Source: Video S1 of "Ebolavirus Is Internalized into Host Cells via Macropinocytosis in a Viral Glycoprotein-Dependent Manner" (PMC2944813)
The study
The authors label Ebola virus particles with a fluorescent dye and follow them on live cultured cells by confocal microscopy, to study the route by which the virus enters.

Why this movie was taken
It is part of the basic description of the live-imaging assay. The cells are Vero cells (African green monkey kidney epithelium), with no drug treatment stated. The particles are Ebolavirus-like particles made from the viral proteins GP (surface glycoprotein), VP40 (matrix) and NP (nucleoprotein); they are non-replicating. Red is DiI, a lipophilic dye in the particle envelope. The cells have no stated label and are not outlined in the two frames seen. Particles were adsorbed for 30 min on ice, then the cells were moved to 37°C. Single panel, one colour. The caption gives one image every 20 s and 15 min at 37°C, but the file has only 17 frames, so the exact time span is unsure. No clock or scale bar is visible in the first and last frames.

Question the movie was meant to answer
How do the labelled particles behave over time after the cells are warmed to 37°C?

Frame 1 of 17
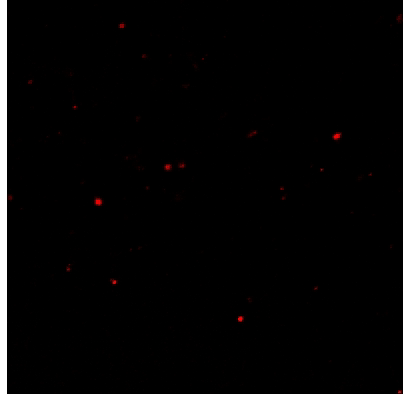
Ebolavirus-like particles are sitting on or near unlabelled Vero cells, probably still mostly attached to the surface after the cold binding step. Each particle has a VP40 matrix that shapes the envelope, NP inside it, and GP on the outside to bind the cell and later drive fusion. On ice, GP can engage attachment factors while endocytosis is essentially stopped. Warming restores membrane fluidity and actin dynamics, so the cell can begin to take particles up. In other work, Ebolavirus is internalised largely by macropinocytosis, then endosomal cathepsins trim GP before fusion deep in the endosomal pathway. The movie asks what bound particles do once this machinery restarts: whether they stay put, drift on the membrane, are carried inward, or lose their dye by fusing.

DiI is still concentrated in separate puncta, with no visible spread into cell membranes, so there is no sign of widespread envelope fusion. The puncta differ widely in brightness, which could reflect dye load, clustering or depth relative to the confocal plane. A few are elongated or paired, which fits filamentous particles or small aggregates. With no cell outline and only one time point, surface-bound and internalised particles cannot be told apart.

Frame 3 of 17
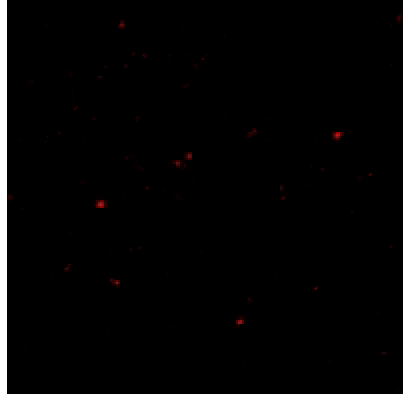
Individual particles now behave differently from their neighbours, so the whole field or cell sheet is not simply drifting. The clearest movers are two neighbouring puncta that shift together in the same direction, mostly in the second half of the interval, and keep roughly the same spacing while the brightest particles elsewhere in the field shift much less. Such joint movement suggests a shared support, perhaps an actin-driven ruffle or patch of plasma membrane, or linked endocytic carriers if they are already inside; chance parallel movement is also possible. Other bright particles only jitter or creep a short way, which fits attachment to a restless membrane or confinement within a vesicle.

Most faint puncta look perfectly still, but video compression simply repeats them unchanged here, so their stillness says nothing about tethering. DiI remains in puncta. Several fade, but this step coincides with a change in compression and does not establish fusion; for individual particles, loss of focus is equally possible. Uptake remains unproven without a surface marker.

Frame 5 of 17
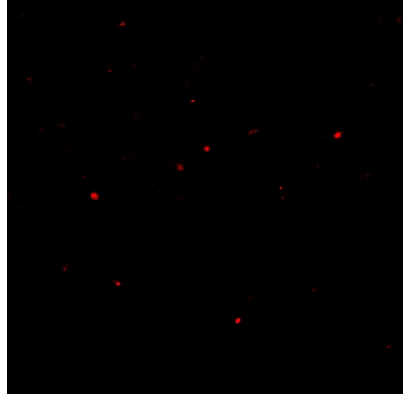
The two neighbouring particles part company, so they are no longer riding one rigid support. One travels steadily away, while its partner shifts slightly in a different direction and then nearly stops, and the gap between them more than doubles. This weakens my earlier suggestion of a shared ruffle or linked carriers; they probably sit on separate membrane patches or in separate vesicles. A third bright particle, almost still at first, then makes a short displacement on a heading far from that of the leading mover. Stop-and-go motion like this could come from actin-driven membrane movement or from vesicle transport along cytoskeletal tracks, and the sampling is too coarse to choose. Other bright particles barely move, so mobility is set locally.

Several faint puncta vanish and one appears in a new place, but compression had been repeating most of the faint ones until this frame, so these changes may have built up at any time since the start. A compression refresh sharpens this frame, so brighter DiI here should not be read as dequenching. DiI remains in compact puncta, with no visible spread to suggest fusion.

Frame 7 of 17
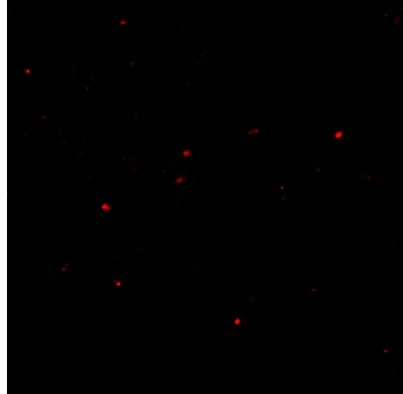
Three bright particles now move independently, each on its own schedule, which fits local engagement with cell machinery better than a flow carrying them all. One stays nearly still, then jumps. A second makes a short shift, then a longer run on a changed heading, assuming it is the same particle in both steps. A third does most of its moving first and then slows. Other bright particles across the field hardly move, so stage drift cannot explain these runs.

Pauses, bursts and turns could come from carriers engaging and releasing motors on microtubules, from actin-driven membrane movement, or from tethered particles shifting their grip. The runs probably show active transport, but without a nucleus or cell edge their direction cannot be called inward.

The jumping particle lengthens roughly along its path before it moves, perhaps a filament reorienting or a cluster under tension. Its DiI stays compact and bright, so nothing here points to fusion, although dye spreading round the wall of a small endosome could still look like one punctum. One moderately bright particle, which had itself only just come into view, disappears, while a brighter one comes into view near the field edge. Particles crossing the focal plane explain both more simply than fusion.

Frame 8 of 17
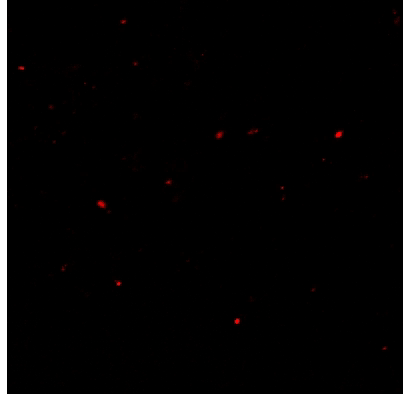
One particle now makes the longest run so far while bright neighbours stay put, so the cell is probably carrying it actively. By the simplest match, the rounder of two nearby particles travels far, ending close to the stationary elongated particle, and the elongated one of the two makes a short move roughly the opposite way, becoming more compact. With a single step between frames the two could have been swapped, but either way at least one has covered a long distance. A directed run fits a vesicle on microtubules better than a tethered particle jittering, though surface transport remains possible.

Elsewhere, the large, bright DiI punctum reverses and starts back along the line of its recent jump, as a cargo pulled by opposed motors or held on an elastic tether might. A small, faint spot appears behind it, on the side where it had a dim shoulder. This may be a cluster shedding one particle, or a carrier separating from a larger compartment; a passing particle coming into focus is also possible. DiI stays compact in both, with no visible sign of envelope fusion. Several other bright particles remain fixed, still tethered or held in stationary vesicles.

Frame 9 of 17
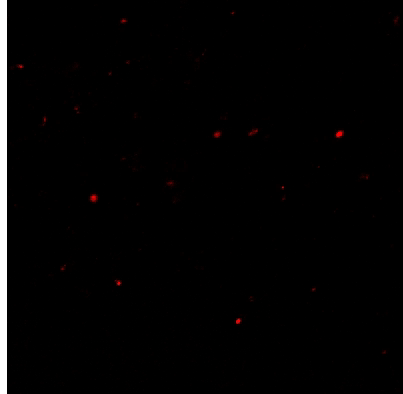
The cell is now bringing the large, bright DiI punctum back to where it sat before its recent jump. It takes a longer step along the heading of its retreat, away from where the small faint spot sat, while several equally bright particles stay almost fixed. Going out and returning along one line fits a loaded vesicle pulled by opposed motors, though an actin-driven patch of surface membrane or an elastic tether could also bring it back. The particle that made the long run now almost stops beside the stationary elongated one, so the two cargoes keep separate schedules.

The large punctum goes from elongated along its path to compact and round. Its contents may have regrouped, a filament may have turned, or part may have left focus. DiI stays concentrated in it, with no visible sign of fusion.

The faint spot is gone from its place, and another equally faint one lies some distance off, but one step cannot link them. My earlier shedding idea therefore gains no support, and a passing particle is just as likely.

Small particles nearby change position so much that they cannot be matched reliably, suggesting that some are highly mobile or crossing the focal plane.

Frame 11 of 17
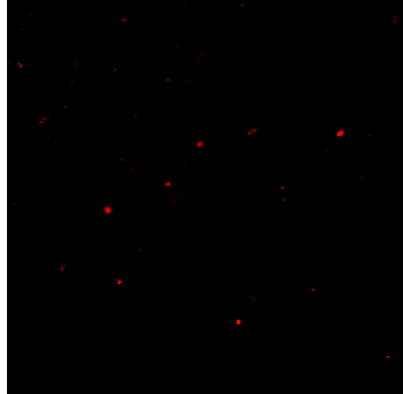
The cell is probably moving two bright DiI-labelled cargoes independently, and each goes back the way it came. The large punctum first takes a short step, then swings into a longer, mostly reversed run that carries it well past where it began. The bright particle between it and the stationary elongated one keeps one heading over both steps, and the second step is nearly twice as long. That heading is almost exactly opposite to its earlier long run, so it is retracing the same line after its pause. A sharp reversal in one and a steady return in the other fit vesicles on microtubules, where dynein and kinesin can pull the same cargo opposite ways. Actin-driven surface movement remains possible, and several equally bright particles stay fixed, so drift is not the cause.

The large punctum elongates roughly along its coming path before the long run, as if under tension, and stays bright afterwards. A fainter particle nearby spreads, then becomes compact and brighter with little net movement, most simply a change of focus or orientation. DiI remains confined to puncta, with no visible sign of fusion.

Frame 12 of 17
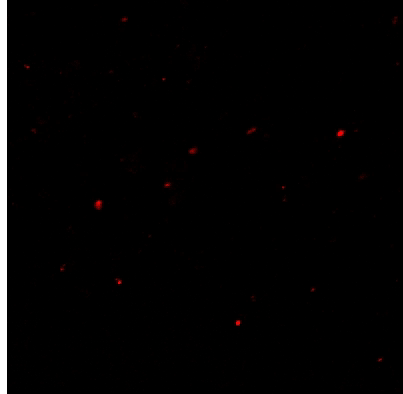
The cell is still shifting both bright DiI-labelled cargoes, and they take steps of similar length on clearly different headings. The large punctum turns straight back along the line of its last long run, while the smaller cargo keeps retreating from the stationary elongated particle. A particle lying between them stays almost fixed, so they are probably on separate tracks or membrane patches. Smaller particles toward opposite edges of the field also seem to shift, in different directions, while several others hold still. Mobility is therefore not limited to the largest cargoes, and still depends on local attachment or motor engagement.

The large punctum lay roughly along its path before this step but ends lengthened at a steep angle to it, so tension along the path cannot account for its shape all the time. A cluster or filament rotating inside a vesicle, or on the surface, fits as well. The other mover becomes oval and dimmer, perhaps by tilting or partly leaving focus.

A faint elongated particle or pair disappears, and a weaker spot lies nearby. It may have moved, gone out of focus or lost dye, and without visible DiI spread fusion cannot be inferred.

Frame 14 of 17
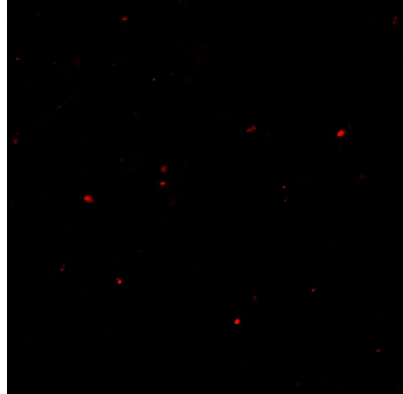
The cell is probably running the same cargoes in bursts, and the DiI-labelled particle nearest the stationary elongated one now brakes. It makes a long step, then one about half as long on nearly the same heading, and closes most of its gap to the almost fixed particle beside it. They remain two separate puncta, so this may be a carrier nearing another endosome or a chance pass, but merging is not shown.

The large punctum does the opposite, barely shifting and then taking a longer step. It turns diagonally first and then moves along that axis with its brighter end leading, which partly revives the idea that pulling orients the cargo.

Several smaller particles nearby also shift toward the same side while faint neighbours hold still. Aligned microtubules or local membrane flow could give this shared bias, which qualifies my emphasis on independent headings. DiI stays punctate, so envelope fusion is still not evident.

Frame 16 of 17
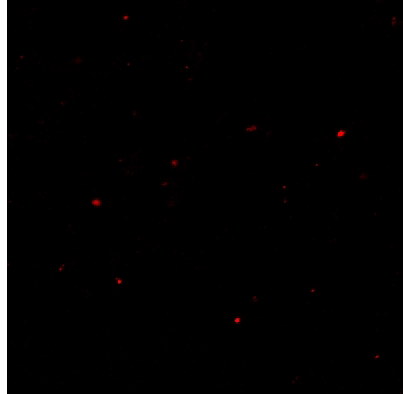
The cell probably reverses two DiI-labelled cargoes on opposite schedules. The large punctum takes a long step, then a shorter one partly back; it lies roughly along the line of the first step beforehand but swings across it by the end, so shape only sometimes matches direction. The particle that had closed on its nearly fixed neighbour carries on past it, then makes a longer run almost the opposite way, ending well clear. Near contact therefore led to no lasting merger, and a chance pass now looks likelier. The neighbour seems to stay put but dims, perhaps by leaving focus; a swap of identities is possible, though one of them would still have moved far.

Opposed dynein and kinesin, or a change of track, could give such reversals. Several small particles hold still, then apparently shift toward one side as the large punctum moves back the other way, so a single shared flow cannot be carrying everything. Other bright particles stay anchored. DiI remains punctate, so even late in the movie there is no visible sign of full envelope fusion.

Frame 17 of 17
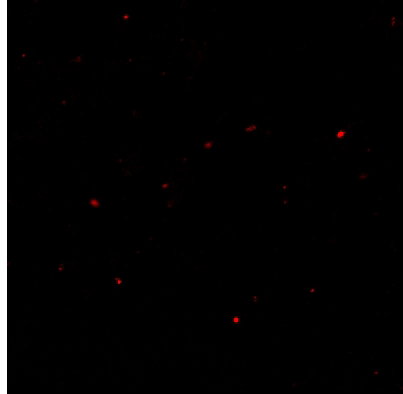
The cell is probably still carrying the smaller of its two mobile cargoes in bursts. By the simplest match, this DiI-labelled particle runs further from the neighbour it had passed and covers nearly half the gap to the stationary elongated one. The large punctum instead almost pauses, shifting slightly and tilting, so each cargo keeps its own schedule. Near the field edge, another particle apparently makes a sizeable move in a different direction, while several bright ones stay anchored.

The neighbour regains brightness in place, so its earlier dimming was more likely a focus or orientation change than dye loss through fusion. Other faint puncta vanish and appear too far apart to match.

After warming, then, this movie shows a mixed population: some particles held, others moving in stop-and-go, reversing runs, probably by active transport. DiI stays punctate to the end, giving no visible evidence of full envelope fusion. Without cell or endosome markers, the movie cannot establish uptake or its route.

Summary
Ebolavirus-like particles bind Vero cells on ice through GP, and warming restarts membrane and cytoskeletal activity. At the captioned 20 s per frame, 17 frames cover about 5 min; related movies of this study hold 40–42 frames, so this file is probably an excerpt, though wider spacing cannot be excluded. At frame 1, DiI marks separate, probably surface-bound puncta. By frames 3–7 a few move independently with pauses and turns. Between frames 7 and 8 a smaller cargo makes a long run toward the stationary elongated particle or pair and pauses there; it then retreats along the same line, is back near a neighbour by frame 14, passes it, and runs out again by frame 17. The large punctum shuttles back and forth and ends close to its starting place. Most bright particles only creep, so stage drift cannot explain the runs. Opposed motors on microtubules are the likeliest cause, with actin-driven surface movement an alternative. DiI stays punctate throughout, so fusion is not evident. In other work, uptake is by macropinocytosis, followed by cathepsin cleavage of GP, binding to NPC1 and fusion in late endosomes (PMC6611598).

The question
After warming, the particles behave as a mixed population. Most bright ones stay held, with slow creep; a few travel in stop-and-go, reversing runs; small faint ones come and go, probably through the focal plane. The stillness of faint ones in frames 1–4 is a compression effect. In the companion movie of particles lacking GP, the trackable particles creep at a similar pace per frame but none makes such runs, so the runs probably depend on GP. The movie answers the question partly. It shows clearly that mobility differs between particles (compare frames 1, 7, 8, 14, 15 and 17, where the bright edge particles serve as references). It does not show that the moving particles are inside the cell, which route they took, or where they were heading, because there is no membrane, nucleus or endosome marker. Coarse sampling makes some identities uncertain, especially for the two neighbouring particles. Fusion is not seen, but it is not excluded: dye spreading within a small endosome could still look like a punctum, and lipid mixing brightens a particle reliably only when it is densely labelled (PMC4807365).

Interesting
1. The smaller cargo's positions in all 17 frames fall close to one straight line, if it is the same particle. It spreads about eight times further along the line than across it, and its two longest runs (frames 7–8 and 16–17) are almost the same length and direction. It is probably reusing a microtubule or a bundle. Fairly confident of the line, less of its cause. Test: faster imaging with labelled tubulin, then nocodazole, with latrunculin to test actin.

2. The large punctum ends near its start despite its excursions, and is about a quarter dimmer and more elongated than at frame 1, while bright stationary particles keep their signal. General bleaching is therefore unlikely; a change of focus, or gradual loss or redistribution of dye or particles, remains. It may be a multi-particle compartment confined by opposing motors. Sure of the return, fairly sure of the dimming, unsure of its cause. Test: z-stacks with Rab5 and Rab7 markers, and a second label on VP40.

3. "Fixed" particles creep slowly in different directions, and one close pair gradually separates from frame 1 to 17. Particles lacking GP creep too, so this is probably not a step of entry but cell surface remodelling on rewarming or slow settling of the sample. Moderate confidence. Test: a membrane marker, immobile beads on the coverslip, and unwarmed controls.

